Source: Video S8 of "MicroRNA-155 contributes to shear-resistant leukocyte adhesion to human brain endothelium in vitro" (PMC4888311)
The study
The authors raise or lower microRNA-155 in a human brain endothelial cell line (hCMEC/D3), with or without inflammatory cytokines, pass leukocyte cell lines over the monolayer under flow, and count the cells that stay attached.

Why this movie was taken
It is a control. The endothelial cells were transfected with a scrambled anti-miR and not given cytokines. THP-1 cells (human monocytic line) are labelled with the green dye CMFDA and pulled through an Ibidi channel slide at 0.5 dyn/cm2 for 5 min; flow is then raised to 1.5 dyn/cm2 for 30 s. Single panel, apparently only the green (FITC) channel; the endothelium is not labelled. A small green arrowhead is drawn on the frames; the caption does not explain it. 10x objective, field of view 640 x 480 µm, stated rate 40 images per min, recording time 5.5 min. No clock or scale bar is visible in the two frames checked.

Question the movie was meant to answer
How do THP-1 cells behave on control, unstimulated endothelium under flow, and do any remain attached when the flow is raised?

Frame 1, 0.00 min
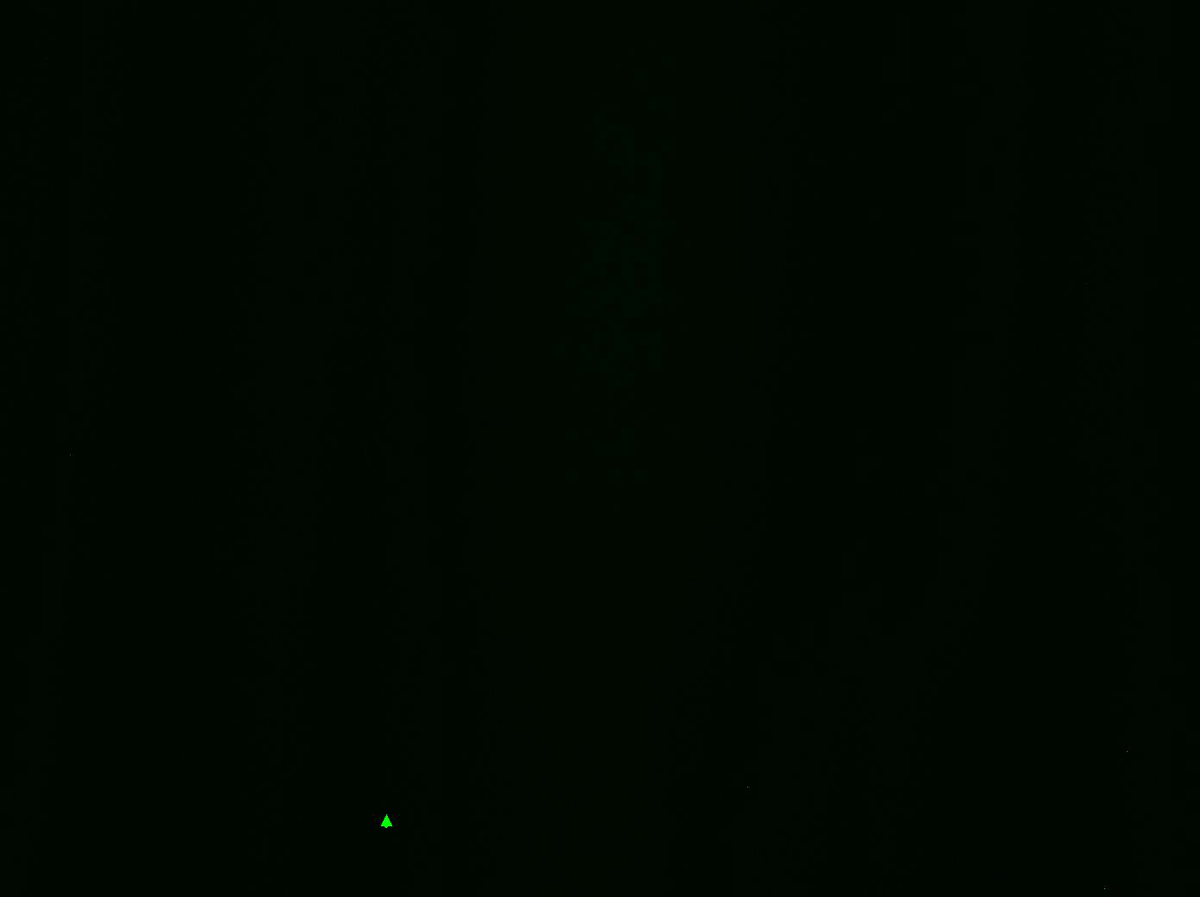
The system is a model of monocyte capture at the blood-brain barrier: a monolayer of human brain endothelial cells (hCMEC/D3) forms the floor of a flow channel, and THP-1 monocytic cells are drawn across it. In brain vessels, leukocytes are generally slowed by brief, reversible bonds, then held firmly when their integrins, such as VLA-4 and LFA-1, bind endothelial VCAM-1 and ICAM-1. Cytokines raise these ligands, and microRNA-155 is the regulator the study manipulates. Here the scrambled anti-miR should leave endogenous microRNA-155 active, and without cytokines the endothelium should offer few adhesion sites. The test is whether THP-1 bonds form at 0.5 dyn/cm2 and then withstand a threefold rise in shear.

At the start, no THP-1 cell can be recognised on the endothelium: there is no cell-sized CMFDA signal, and the one bright mark is the drawn arrowhead. CMFDA is trapped in the cytoplasm of live cells, so an arriving monocyte should appear as a bright body. A very weak, banded diffuse signal could be cells high in the channel, but may be an image left over from earlier recording: a companion movie of the same study clearly opens with such a leftover. The frame therefore gives a near-empty baseline and says nothing about adhesion. The unlabelled monolayer cannot be seen, so its confluence and health have to be assumed.

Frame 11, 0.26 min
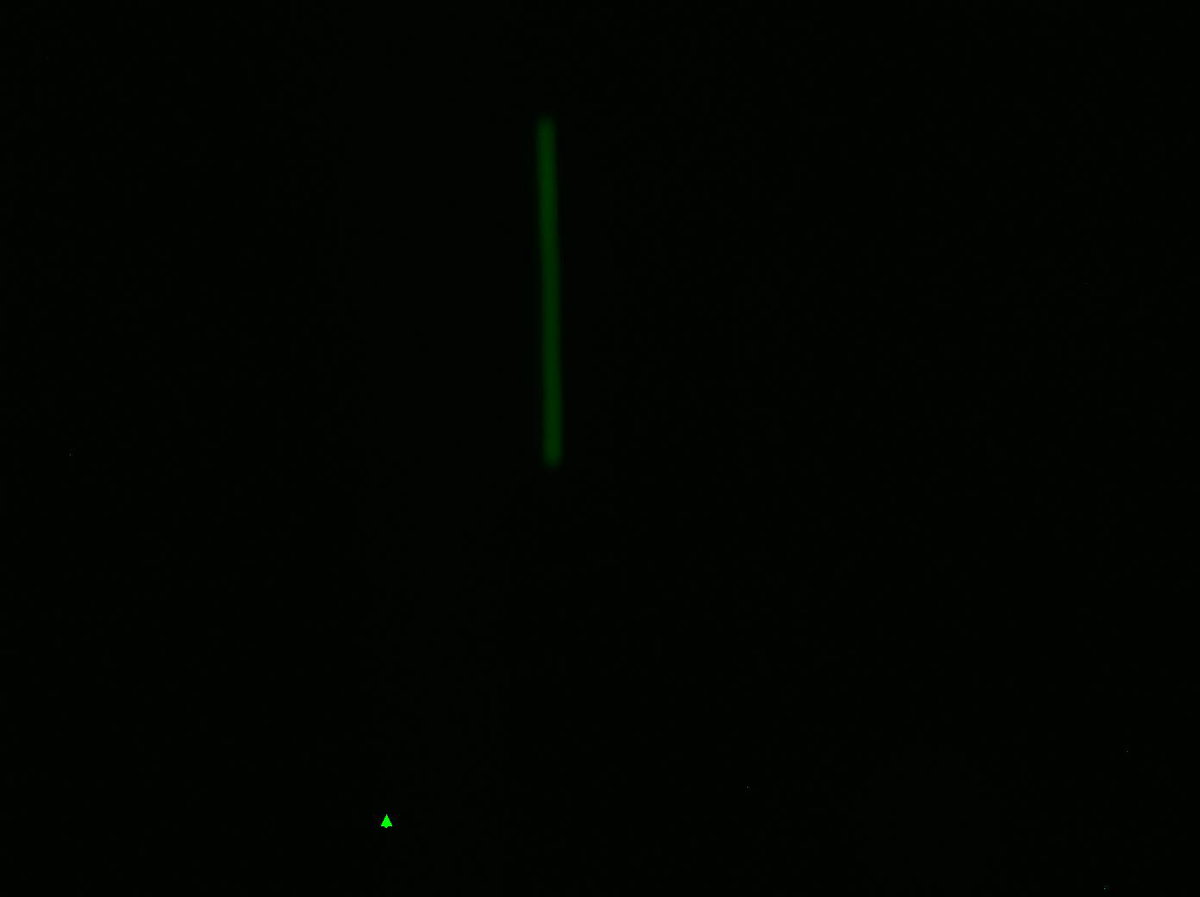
THP-1 cells are being carried over the endothelium one at a time by the flow, without being captured. One was cut by the field edge at 0.23 min and gone 1.5 s later; the first to leave a complete path is here at 0.26 min. During one exposure its CMFDA signal is drawn into a straight streak about as wide as a cell and roughly 180 µm long. Even if the exposure filled the whole 1.5 s between images, the cell was moving at more than 100 µm/s, and faster if the exposure was shorter. Leukocytes rolling on selectins or VCAM-1 usually travel at a few to tens of µm/s, so this cell is probably drifting freely near or above the monolayer. The streak is evenly bright, with no spot where the cell lingered, so there is no sign of even a brief tether.

The streak gives the flow axis but not its direction. The weak diffuse signal of the opening image vanished within 1.5 s and has not returned, which fits a leftover image better than a suspension flowing overhead. No round, stationary THP-1 cell is present, so none has adhered here. That fits unstimulated endothelium displaying few ligands, although two passing cells are too few to judge.

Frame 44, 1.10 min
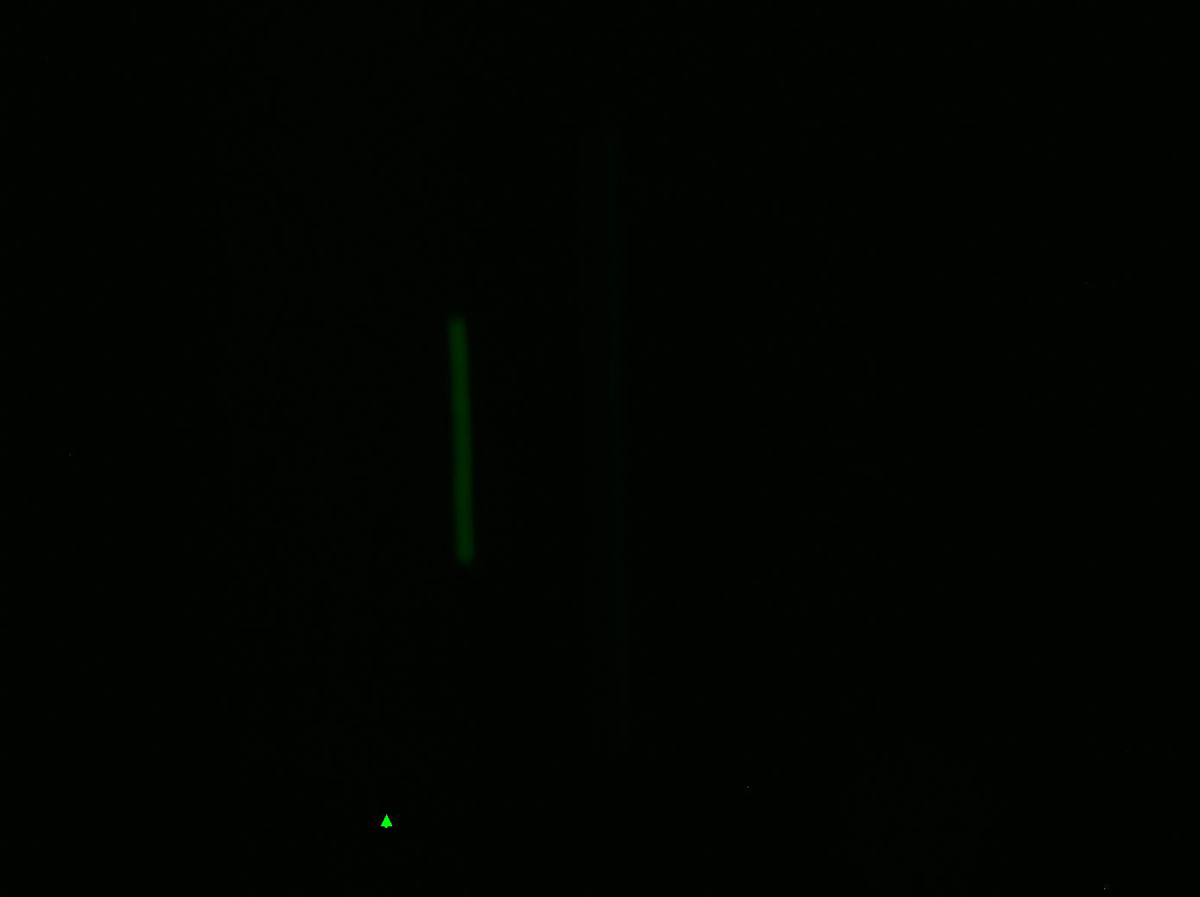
THP-1 cells are still being carried across the endothelium without being held. Only a few have crossed since 0.26 min, and each was gone by the next image. The one at 1.07 min left a path of at least 340 µm with three brighter spots. It slowed there for a fraction of its transit, through fleeting bonds or an uneven flow, and did not stay. At 1.10 min a different cell has left an evenly bright CMFDA streak about 130 µm long. Allowing for its own width, it moved at 80 µm/s or more, somewhat slower than the cell at 0.26 min if the exposure was the same, but still faster than typical rolling. A much fainter parallel streak, roughly 340 µm long, is probably another THP-1 cell travelling at least twice as fast.

Such a spread is expected in shear flow, where fluid speeds up with height. The slower cell probably skims the monolayer, while the faint one rides higher and out of focus, where it cannot reach endothelial ligands. Weak, fleeting bonds could also slow the nearer cell, but its streak shows no pause.

After about a minute, no stationary THP-1 cell is visible. This still fits low ligand display, but few cells have been sampled.

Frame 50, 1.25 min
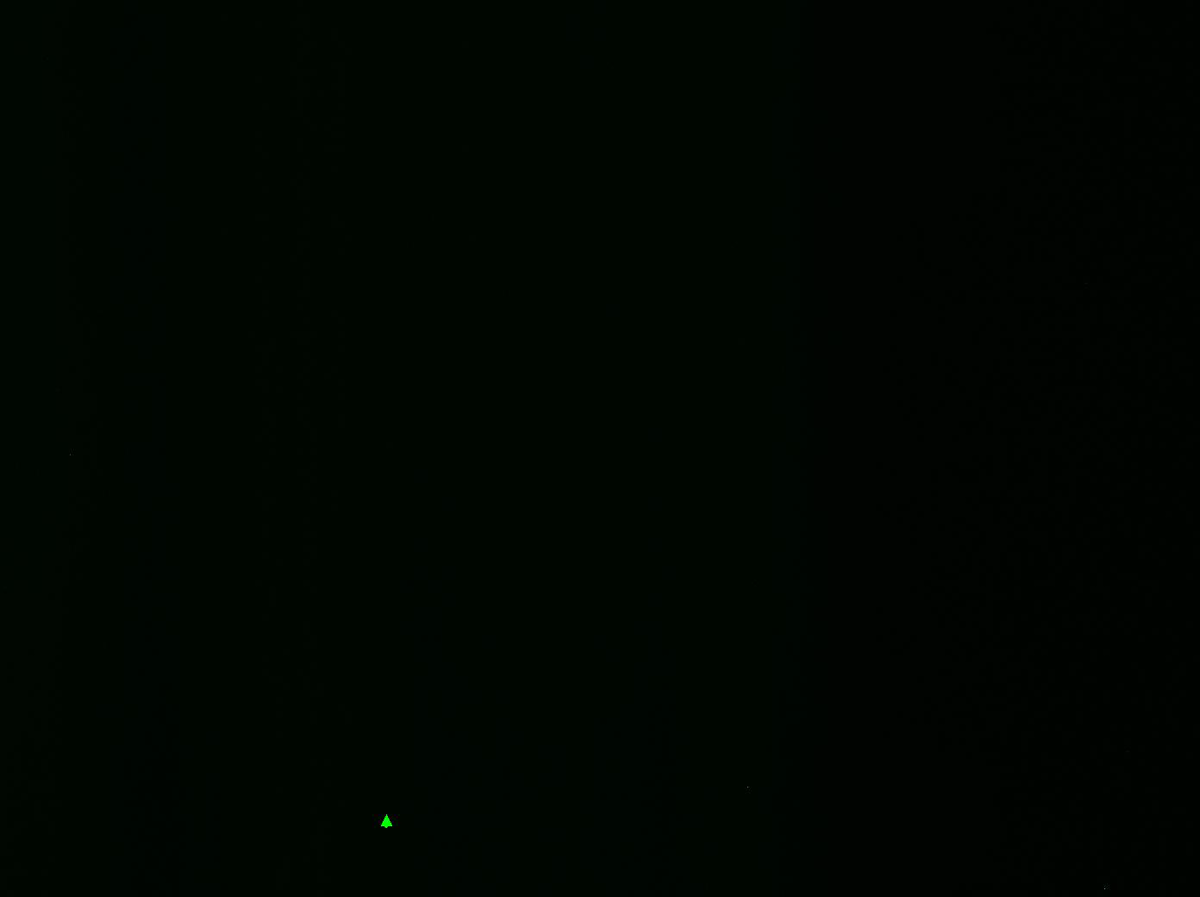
THP-1 cells keep passing over the unstimulated endothelium without arresting. The slower cell from 1.10 min left the field, as expected if it kept drifting at 80 µm/s or more, so any weak contact with the monolayer did not become firm adhesion. A broad, blurred CMFDA streak then crossed the whole field, probably a cell riding above the focal plane. A narrower streak at 1.23 min covered about 470 µm, implying more than 300 µm/s. Its dimness fits a cell passing each point quickly. At 0.5 dyn/cm2 in a watery medium, a freely carried cell should move at a few hundred µm/s just above the wall, so nothing here requires bond formation.

By 1.25 min no distinct THP-1 cell remains in view. A weak diffuse signal has appeared across more than half of the field, which had stayed flat through 1.23 min apart from single passing cells. It is probably the front of the main suspension passing far out of focus overhead, and does not indicate attachment. Low ligand display remains a reasonable explanation, but the fast cells may never have touched the endothelium, so they barely test it.

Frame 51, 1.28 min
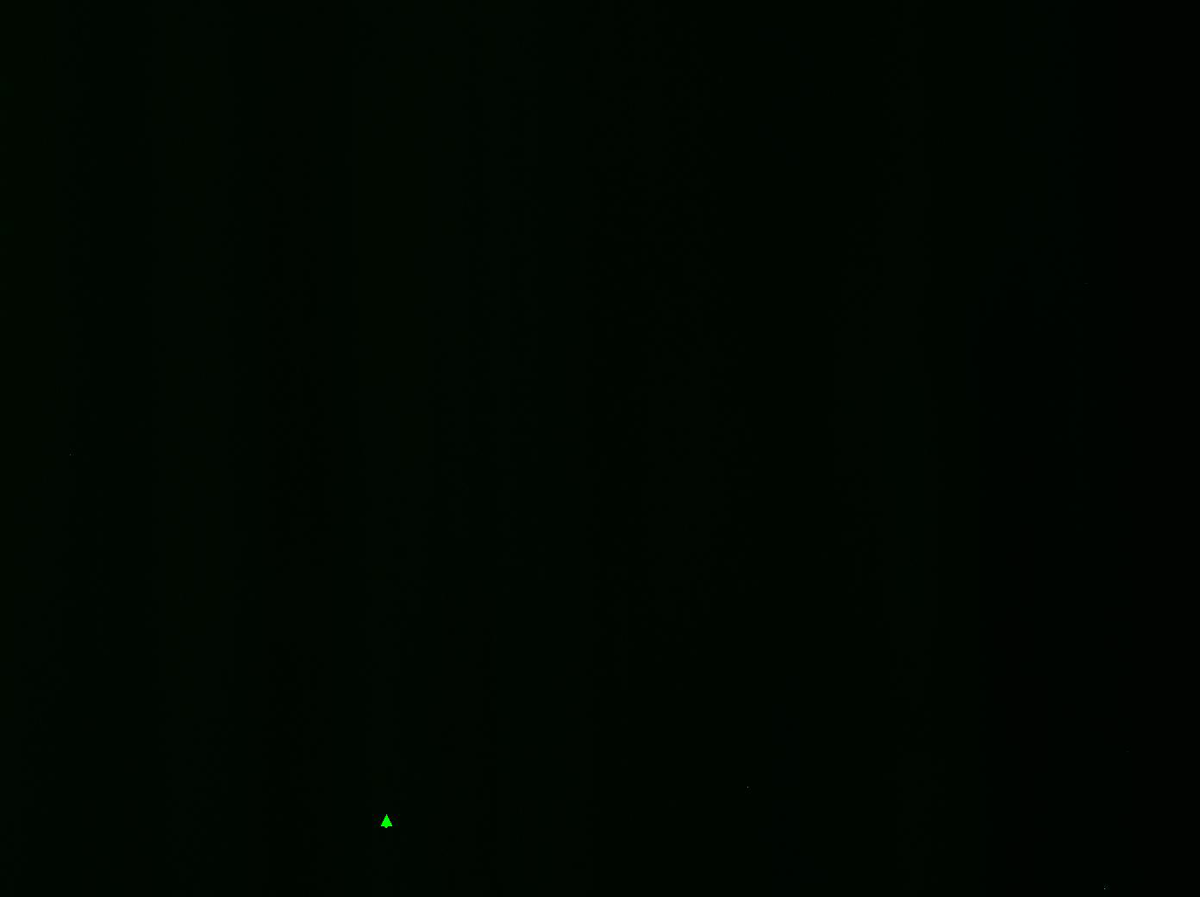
No THP-1 cell is captured over these roughly 2 s, and none passes in focus: the endothelium still carries no cell-sized CMFDA signal. Only the weak diffuse signal changes, becoming stronger, spreading over most of the field and resolving into broad, soft-edged bands along the flow axis. The likeliest source is THP-1 cells carried high in the channel, where defocus spreads their light and fast flow smears it lengthwise. The rise is too large for the camera's frame-to-frame fluctuation, which was much smaller during the first 70 s or so, but the signal is still too weak and blurred to count cells.

If these are cells, they are too far above the monolayer for their integrins to meet endothelial ligands, so their passage says nothing about adhesiveness. The few specks that stay put are much smaller than a monocyte and are not adherent cells. The earlier reading stands: no adhesion so far, but few cells have come close enough to test the endothelium.

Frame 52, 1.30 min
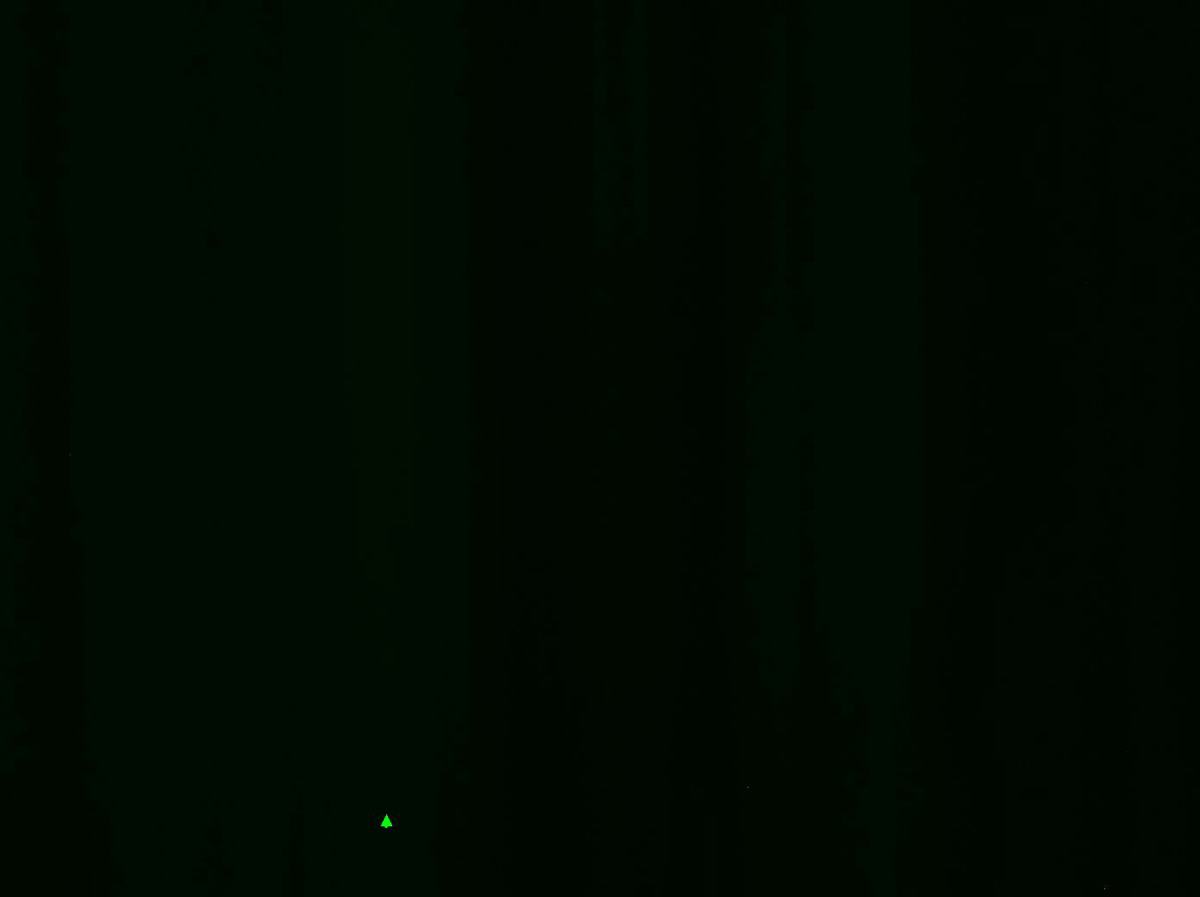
THP-1 cells are probably still being carried high above the endothelium, and none is captured in this interval of about 1.5 s. The weak diffuse CMFDA signal now forms clearer bands along the same axis as the earlier streaks, which supports the idea that it comes from cells in the flow and not from camera noise alone. The widest band is roughly 200 µm across, many times a monocyte's diameter, so it probably blends light from one or more strongly defocused cells. Its sharp steps are likely compression of a very dim signal, so it gives no cell count or reliable speed.

A narrower, shorter band entering from one edge could be a cell somewhat nearer the focal plane, but it is too faint to be sure. With no compact, stationary cell body on the monolayer, there is still no adhesion, and cells passing at this height leave the endothelium's ligands untested.

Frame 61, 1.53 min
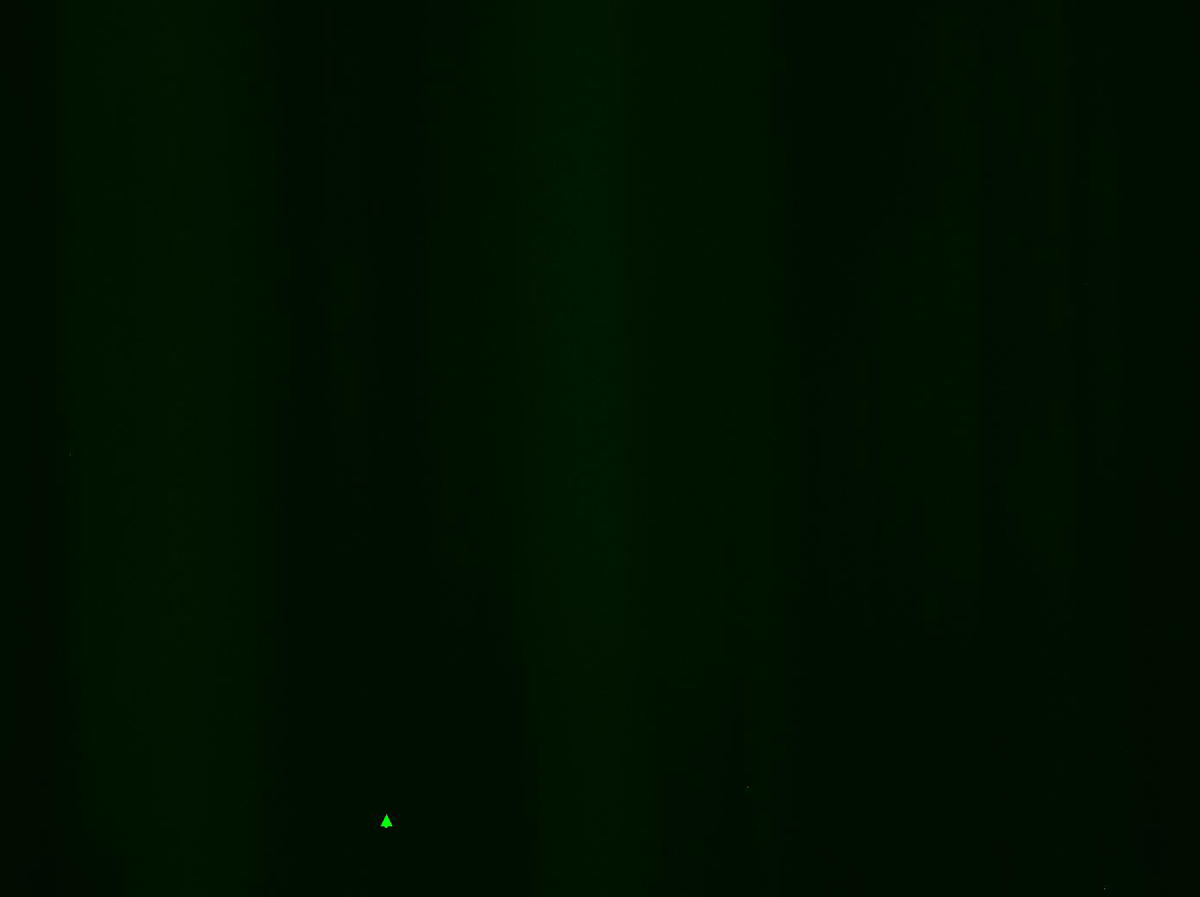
More THP-1 cells are probably now streaming through the channel above the endothelium, as the bulk of the suspension follows the front that arrived at about 1.25 min. Over about 14 s the diffuse CMFDA signal roughly doubles, and its broad bands lie along the flow axis but change position from image to image. Different cells passing overhead would do this, whereas attached cells would stay put and leaked dye would give a more even haze. The signal is still too blurred to count cells.

Fluid moves fastest at mid-channel, so cells carried there should arrive before those near the wall. Cells denser than the medium also need time to settle, so close contacts with the monolayer may become commoner later; that is a prediction. No compact, stationary THP-1 cell is visible yet, so there is still no adhesion, and the endothelium remains barely tested.

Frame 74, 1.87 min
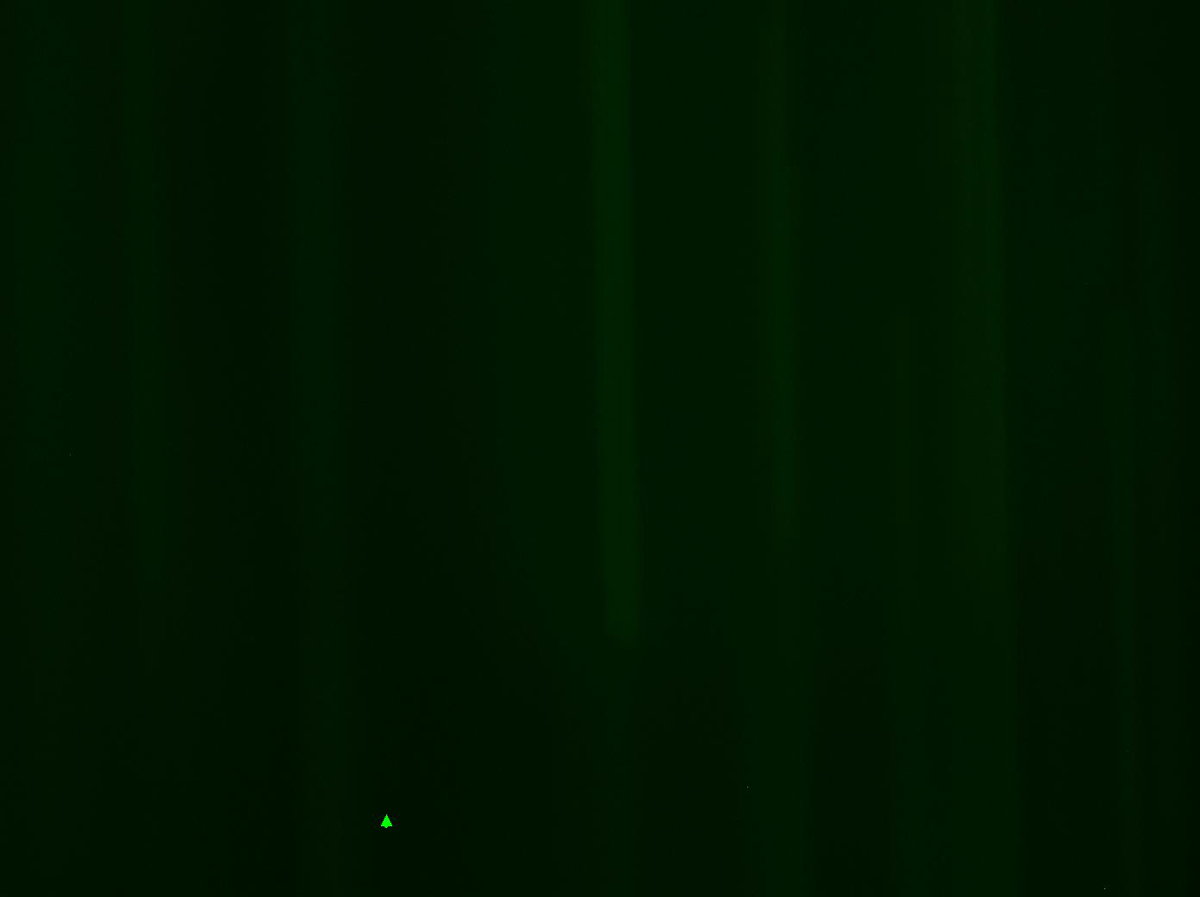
More THP-1 cells are being carried past, some now probably closer to the endothelium, but none is captured. At 1.59 min one cell passed near the focal plane, leaving a narrow CMFDA streak about 170 µm long, so it moved at 100 µm/s or more. Its path bends sideways by only a few micrometres, perhaps around an uneven endothelial surface, and shows no clear pause. It was gone about 3 s later, so any contact did not become firm adhesion.

The diffuse signal has strengthened and now includes several narrower bands. The clearest is about 20 µm wide, close to a mildly defocused monocyte, and runs at least 340 µm before ending within the field, implying more than 200 µm/s. This is consistent with later, lower-riding cells, as predicted at 1.53 min, though a denser suspension would also give more bands. With no stationary cell body, low ligand display remains plausible, but close encounters are still few.

